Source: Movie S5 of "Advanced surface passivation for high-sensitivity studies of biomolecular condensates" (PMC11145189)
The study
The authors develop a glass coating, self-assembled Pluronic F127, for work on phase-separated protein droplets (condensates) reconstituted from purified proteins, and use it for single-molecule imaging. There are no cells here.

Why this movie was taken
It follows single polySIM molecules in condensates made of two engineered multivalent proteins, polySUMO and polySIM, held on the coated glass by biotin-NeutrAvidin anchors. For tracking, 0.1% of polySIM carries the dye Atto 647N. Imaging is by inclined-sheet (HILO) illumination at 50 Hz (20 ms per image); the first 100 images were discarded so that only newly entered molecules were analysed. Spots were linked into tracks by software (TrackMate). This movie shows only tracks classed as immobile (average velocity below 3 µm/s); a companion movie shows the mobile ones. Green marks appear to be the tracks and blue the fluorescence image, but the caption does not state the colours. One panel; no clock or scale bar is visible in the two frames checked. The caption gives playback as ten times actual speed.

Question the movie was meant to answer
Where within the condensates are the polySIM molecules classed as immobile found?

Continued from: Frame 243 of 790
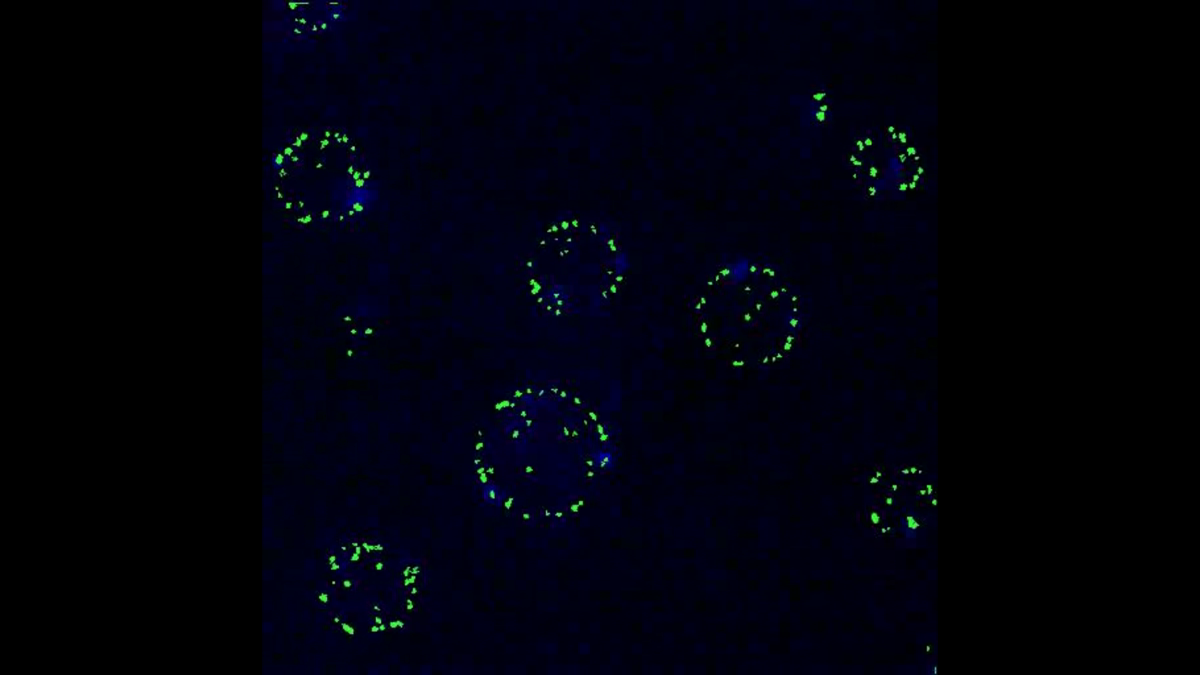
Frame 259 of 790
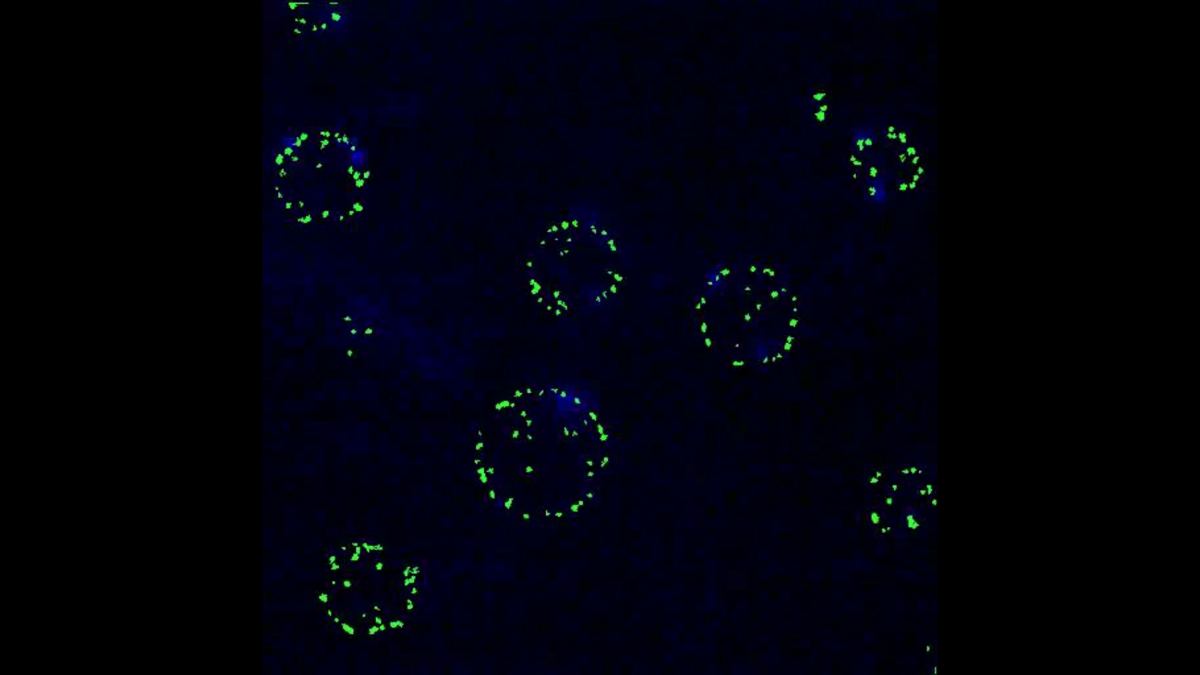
PolySIM is still stopping mostly at droplet edges, with about ten to fifteen stops added. On the upper-middle droplet's right rim, a lingering blur gives way to a compact spot slightly lower, where the tracks grow; polySIM probably slowed there, though a second molecule could have replaced the first. A new capture at the large ring's lower right stays lit for several frames, then goes dark.

Not every molecule near an edge qualifies as immobile. On the left droplet's right side, a blur lasts about half the interval and vanishes without a clear new stop, so polySIM can linger there while mobile or out of focus.

The interior also catches some: a compact spot lights up well inside the large droplet's upper half, gains a track and soon goes dark, and the lower-left droplet gains a stop inside its outline. In the upper-right droplet, a central blur precedes a stop near the right rim. Faint haze appears between droplets, probably unfocused polySIM in solution, yet no new stop forms on the open glass, consistent with the coating resisting adsorption.

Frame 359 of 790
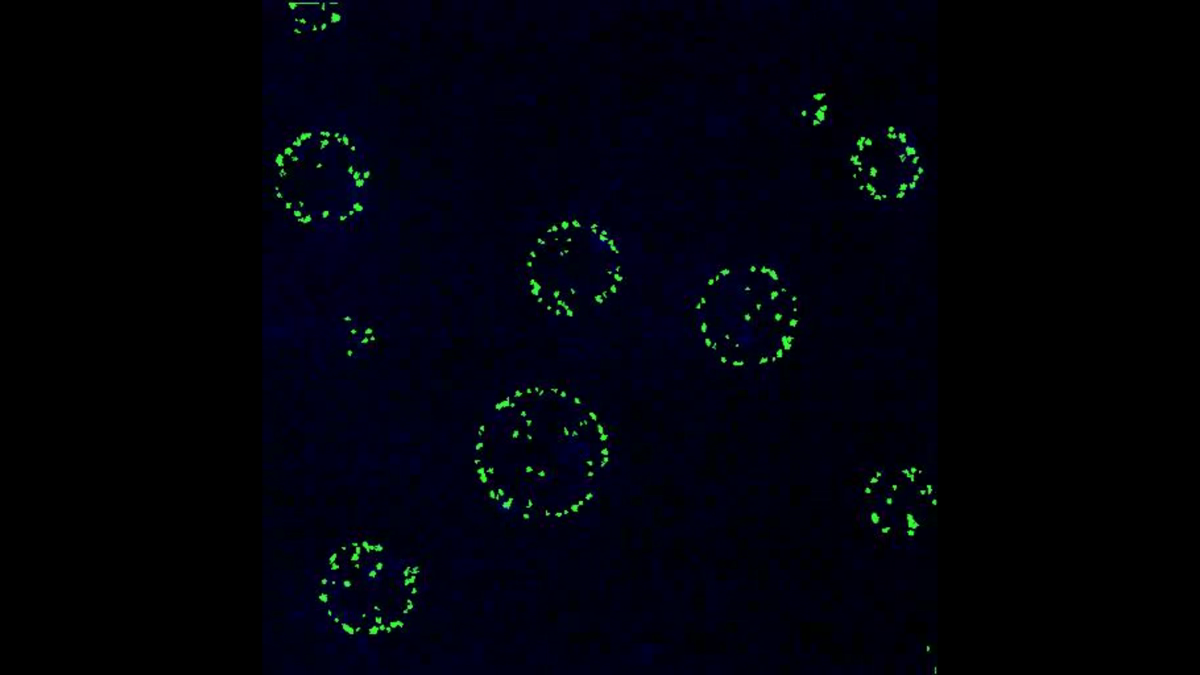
PolySIM is still being held chiefly at droplet edges, with thirty to forty separate stops added. The upper-right droplet's open bottom is now nearly closed: diffuse signal there coincides with new captures. New stops commonly fall between old ones, so the edge seems able to hold polySIM almost anywhere along it, not only at a few favourable sites. If anchors lie beneath the whole droplet, binding to them alone should also fill the middle, and mobile polySIM in the companion movie does reach the middle. The rings therefore point toward the droplet-solution interface, or the line where it meets the glass, as the place of holding.

Interior holding continues in the minority. In the lower-left droplet, polySIM appears as a compact spot beside diffuse signal, gains a track and goes dark. The right-middle and large droplets also gain stops well inside.

The small left group reaches six stops without forming a ring, while the cluster beside the upper-right droplet broadens leftward. Both are probably small droplets in which edge and interior cannot be told apart. Open glass between droplets still collects no clear stops.

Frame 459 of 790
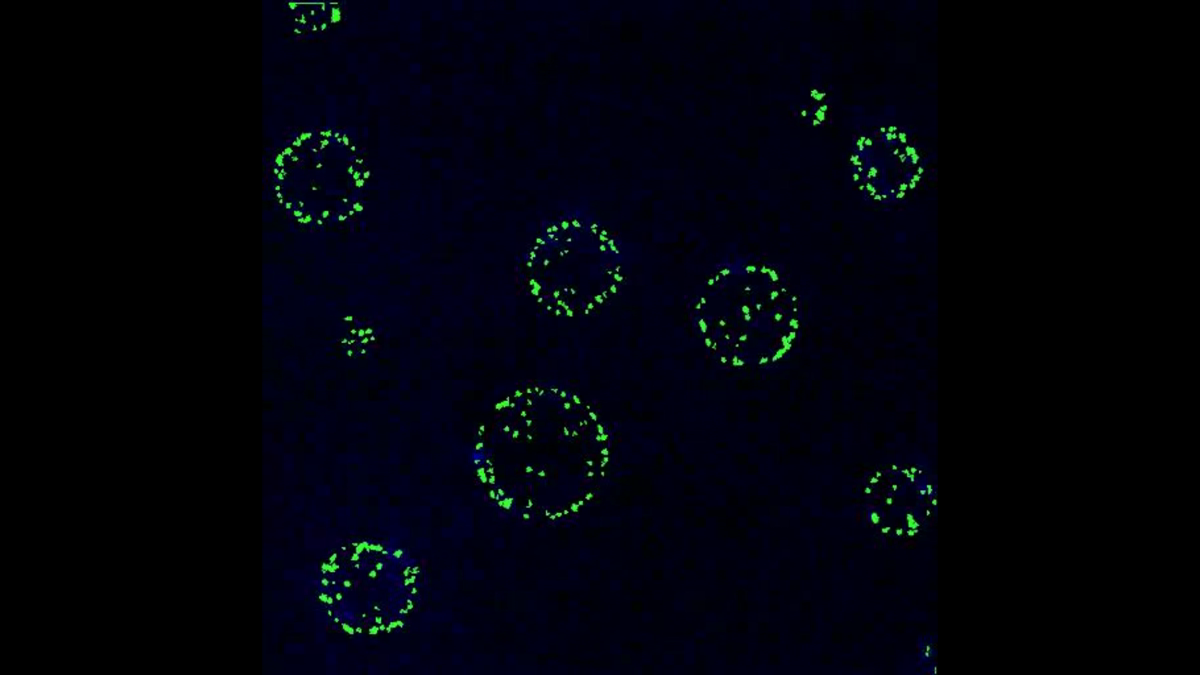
PolySIM keeps entering the droplets and stopping mostly at their edges. Roughly thirty-five to forty separate stops are added, a pace similar to the previous hundred frames, so unbleached molecules are still being supplied, presumably from solution. The lower-left droplet's open upper-right rim gains a stop, and the right-middle droplet's lower-right arc becomes almost continuous.

Interior capture can be brief: near the left droplet's centre, a compact spot within diffuse signal gains a track and is soon dark. Another polySIM stops about a third of the way in from the upper-middle droplet's left rim, and the right-middle droplet gains central stops. The large droplet's lower middle stays largely empty.

The small left group roughly doubles to eleven or twelve stops and fills a compact patch without a ring, as expected if its edge and interior blur together. The companion movie now draws mobile tracks there too, so this is a droplet rather than bare glass.

Geometry may also sharpen the rings: a droplet's steep side is seen nearly edge-on, so polySIM held at different heights would project onto one narrow band. This supports an interface location but could exaggerate the enrichment.

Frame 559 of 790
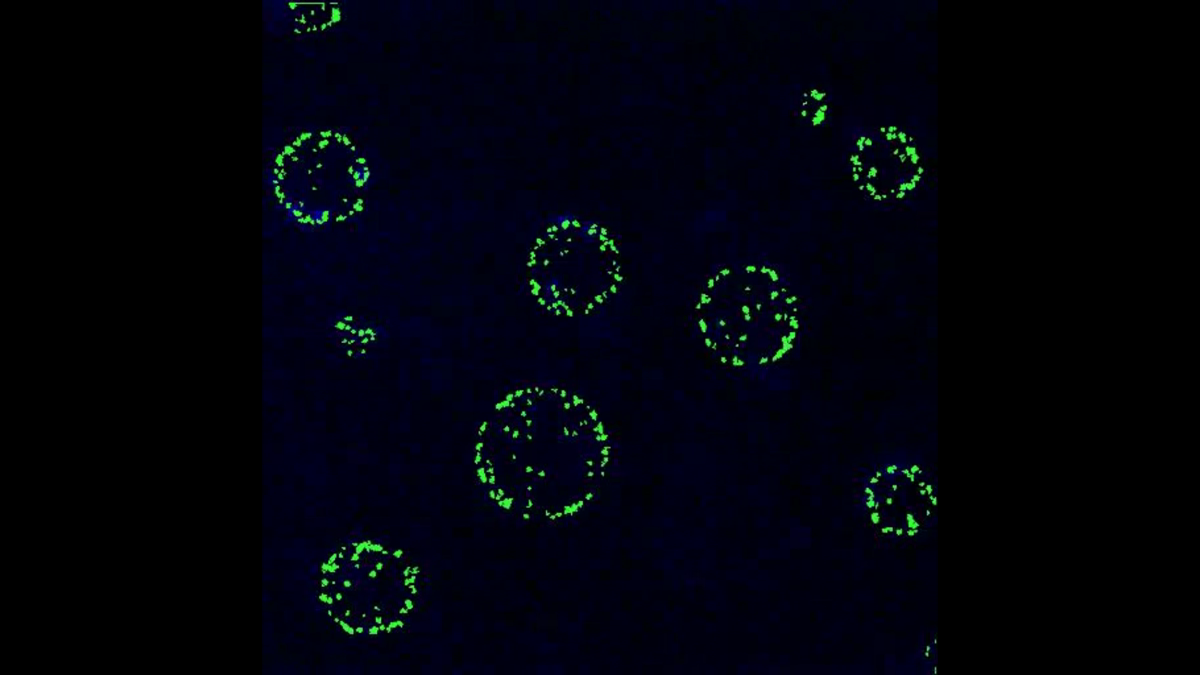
PolySIM is still entering the droplets and being held mostly at their edges, adding roughly twenty-five to thirty stops. The left droplet's left and right rims fill further, the lower-right droplet gains stops along its left rim and top, and the large droplet's lower-right arc thickens. The circles keep their size and place, so this is turnover of molecules within settled droplets.

In the small left group, diffuse signal first appears at the left side, then new stops form there, and later a blur lies on the opposite side before going dark. One polySIM may have been held, released and moved across a small droplet, though a second arrival would look the same. The new stops also widen the patch leftward, so its true outline was larger than the earlier tracks showed.

Interior capture remains sparse: the large droplet gains only about two stops well inside. Transient haze between droplets again leaves no stop on open glass, consistent with effective passivation.

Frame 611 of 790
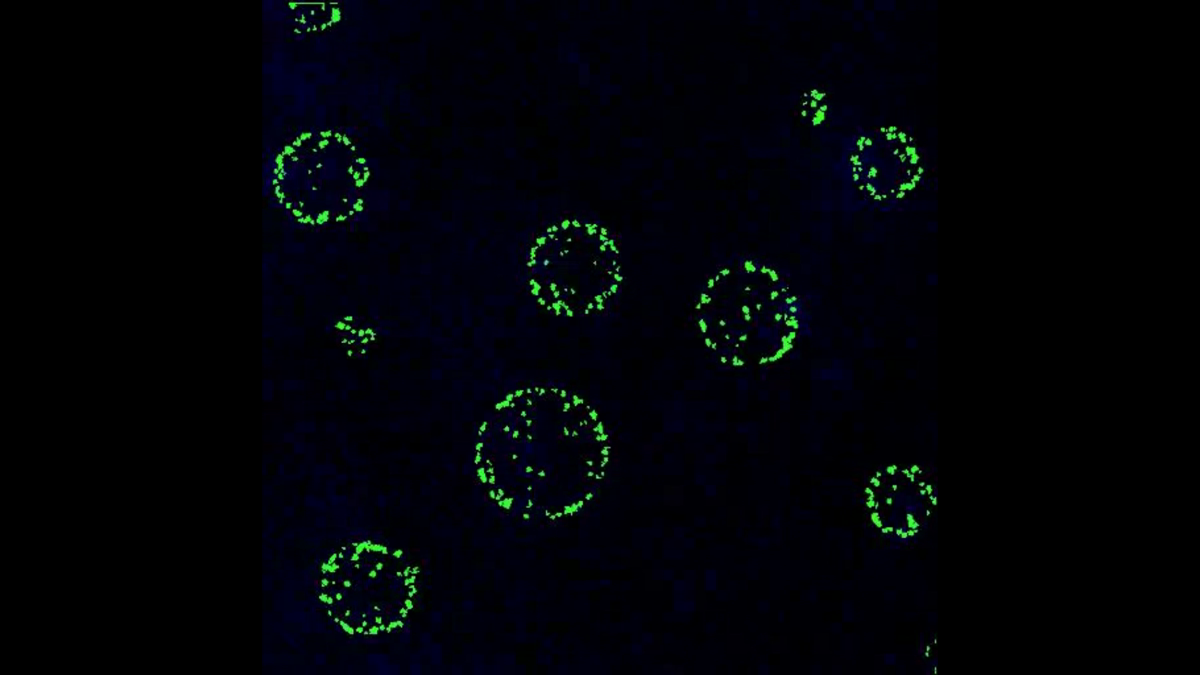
PolySIM is still stopping mainly at droplet edges, with about ten clearly separate stops added and several marks enlarged at existing sites. Capture keeps nearly its earlier pace until about frame 600. Then, within roughly ten frames, the background fluorescence falls by about 40% and lit molecules become scarcer. Bleaching alone should fade the signal gradually, so the supply of dyed molecules or the recording itself probably changed.

Along the right-middle droplet, diffuse signal appears at the top, where the tracks then grow outward. Signal next lies at the upper left, then also at the upper right, and finally at the right rim. One polySIM could have explored part of the interface between brief holds, but signal on both sides at once means more than one molecule is probably involved.

The upper-middle droplet's inner right half gains a stop close to a blur. In the upper-right droplet, diffuse signal shifts from the lower-right edge toward the lower left without a clear new stop, fitting polySIM that stays mobile inside. A bright blur at the large droplet's upper-left rim likewise vanishes without an obvious new track, so reaching the edge does not guarantee being held.

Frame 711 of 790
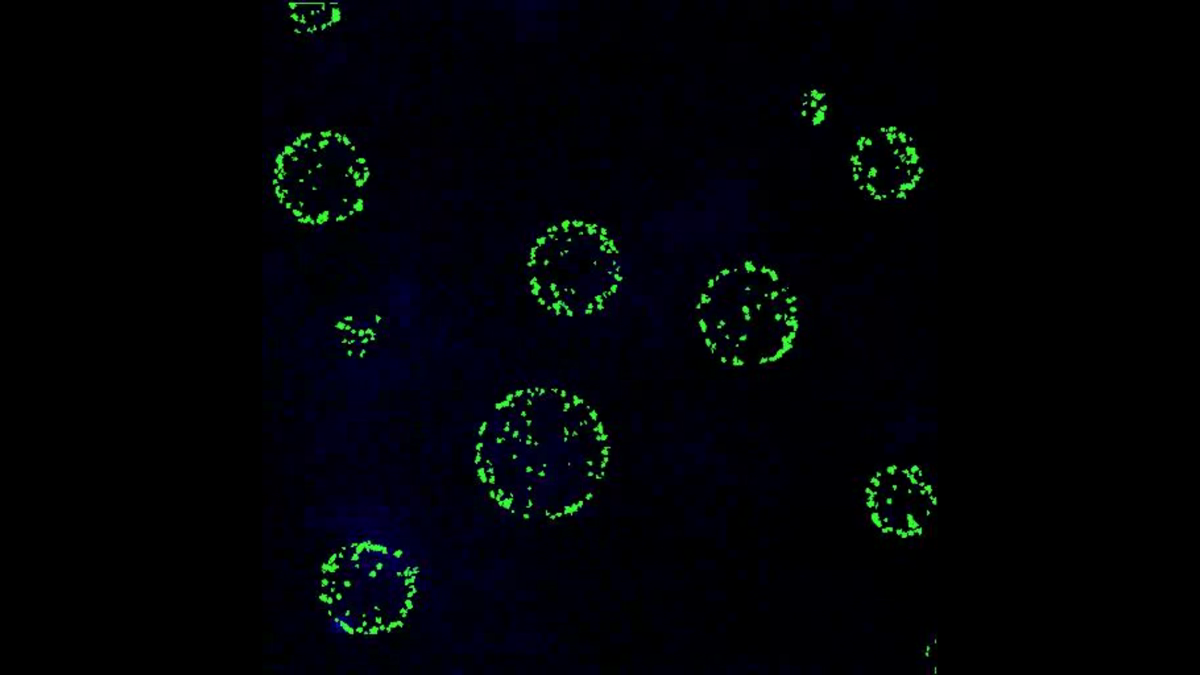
PolySIM keeps visiting the droplets, but far fewer molecules light up and about half as much track is added as over frames 459-559. Roughly twenty separate stops form. The mobile class in the companion movie slows at the same time, so arrivals or their detection fell overall rather than edge capture in particular. The spots that remain are as bright as before. The droplets keep their size and position.

A larger share of the clear new stops now lies inside. The large droplet gains about five there, most in its upper half, including one just inside the left rim where a bright spot lights up and goes dark; its lower middle remains sparse. Rims already crowded with tracks hide some new edge stops, so this shift may be partly apparent.

In the left droplet, diffuse signal near the upper left is followed at once by a stop just inside that rim, and later a spot in the left half of the interior also gains a small track. A bright blur at the bottom leaves no clear stop, so contact with the edge does not always lead to holding.

The small left group gains one stop set apart at its upper right. It probably marks that droplet's wider edge, but a chance landing on nearby glass cannot be excluded.

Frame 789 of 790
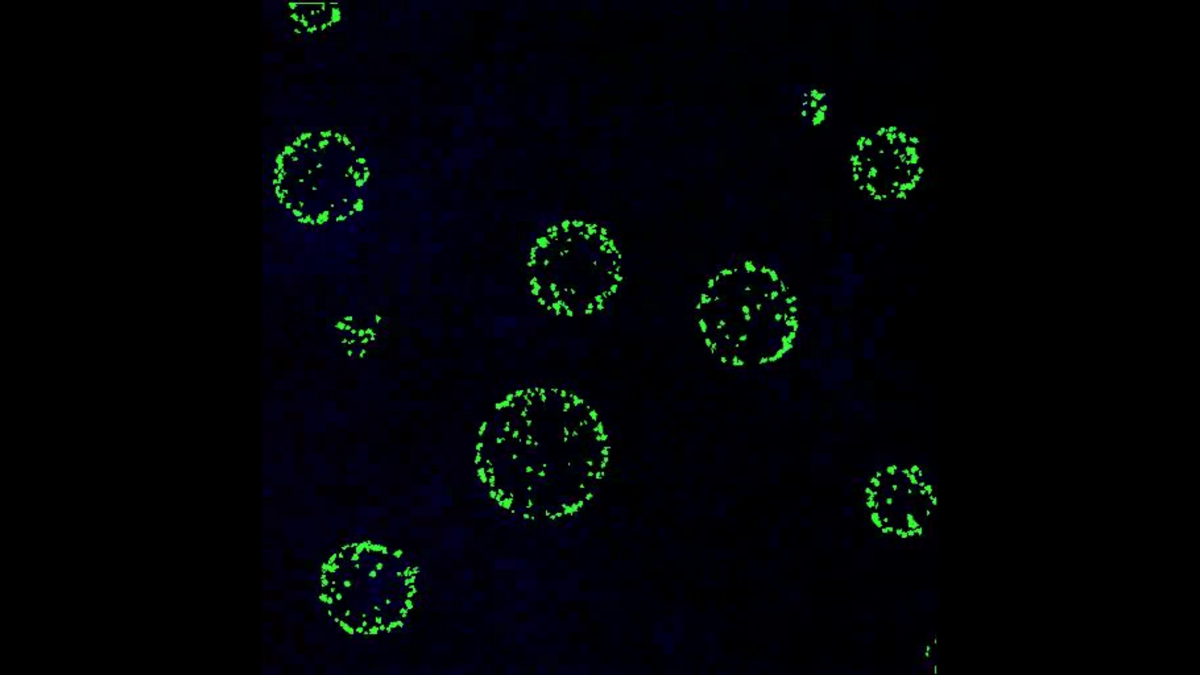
PolySIM still reaches the droplets at a low rate, and about a dozen separate stops are added, with other marks enlarged. In the upper-right droplet, a blur near the lower right tightens into a spot that gains a track, and a second molecule is recorded inside the upper half almost at once. In the upper-middle droplet, diffuse signal at the upper-left rim is followed by growth of the track there, and another spot becomes a stop just inside the top. A bright blur in the lower part of the left droplet leaves one small stop before going dark. In contrast, a blur at the lower-right droplet's rim vanishes without a clear stop. The mobile class is equally sparse, so few dyed molecules are being seen at all, rather than the edge losing its hold.

The record answers the question: immobile polySIM is found mostly at droplet edges, with a sparse interior minority and none on open glass away from the droplets. Mobile polySIM crosses the same interiors in the companion movie, so the middle is not inaccessible. That fits slower motion or tighter binding at the interface, but droplet geometry and anchors where the edge meets the glass could contribute, and these tracks alone cannot separate them.

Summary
PolySUMO and polySIM crosslink through many weak contacts into dense droplets anchored on passivated glass, while sparse dyed polySIM enters and is recorded whenever it moves slowly enough. Only frame numbers are given here; playback speed and recording rate do not fix how many images each frame spans. At frame 3, about fifteen scattered stops could not be assigned to any part of a droplet. By frames 19-39 they formed arcs, by frame 133 over one hundred stops traced several nearly complete rings, and by frame 459 the outlines were largely filled. From about frame 600 to 613 the background fluorescence fell by roughly 40%, lit molecules became about three times rarer, and both immobile and mobile tracks then accumulated at about half their earlier pace or less. The spots that remained were not dimmer. So abrupt a change is hard to explain by bleaching alone; a change in the supply of dyed molecules or in the recording is possible.

The rings kept their size and position, so individual polySIM came and went within settled droplets. Many molecules went dark after brief stops, while others stayed lit longer. Several untracked interior blurs are drawn as mobile molecules in the companion movie of the same images. The tracks accumulate, so they record past stops rather than molecules still held.

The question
PolySIM classed as immobile is found mostly at droplet edges, with a sparse interior minority and none on open glass away from the droplets. For location in projection, the movie answers clearly: frame 39 shows the first arcs, frame 163 near-complete rings, and frames 459 and 789 narrow rings around sparser interiors. In the seven larger droplets, about 15% of separable stops lie within the inner three-quarters of the radius, which covers 56% of the area; crowded rims hide some edge stops, so the true share is probably lower. Two small clusters resolve no ring, so edge and interior cannot be separated there.

The companion movie supplies the control. Mobile tracks fill the same discs, with roughly 40-50% of their drawn length in that inner zone, and the immobile rings lie at the outer limit of the mobile tracks. Newly entered polySIM therefore does reach the middle, and limited penetration before bleaching cannot be the main cause of the rings. The cause is otherwise answered only partly: interfacial binding, slower motion, anchors at the droplet-glass edge and steep droplet sides remain possible. The rings show where slow polySIM was recorded, not total polySIM concentration.

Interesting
1. Slow polySIM occupies a similarly narrow band in droplets of different sizes (frames 459 and 789). This could mean a thin interfacial layer with distinct network structure. In other systems, mRNA is often found confined at granule boundaries (PMC10526803), and simulated condensate proteins are most expanded at the interface (PMC9748015). I am fairly confident of the pattern but not of the cause, since projection and localisation error also set the width. Three-dimensional tracking, with an independent droplet label, would test it.

2. PolySIM may switch from moving to held within a droplet. In the large droplet's interior near frame 71, and along the right-middle droplet's left rim near frames 213-221, mobile tracks in the companion movie lead up to a recorded stop. Confidence is moderate, because two molecules in turn would look alike. Following single molecules through both classes, and measuring how often the switch happens at the rim and in the interior, would test it.

3. After the drop near frame 600, about a third of separable new stops lie inside, against about an eighth before. The droplets may have changed, but crowded rims hide new edge stops and the counts are small. Confidence is low. Counting tracks from the original coordinates, rather than from overlapping marks, would settle it.

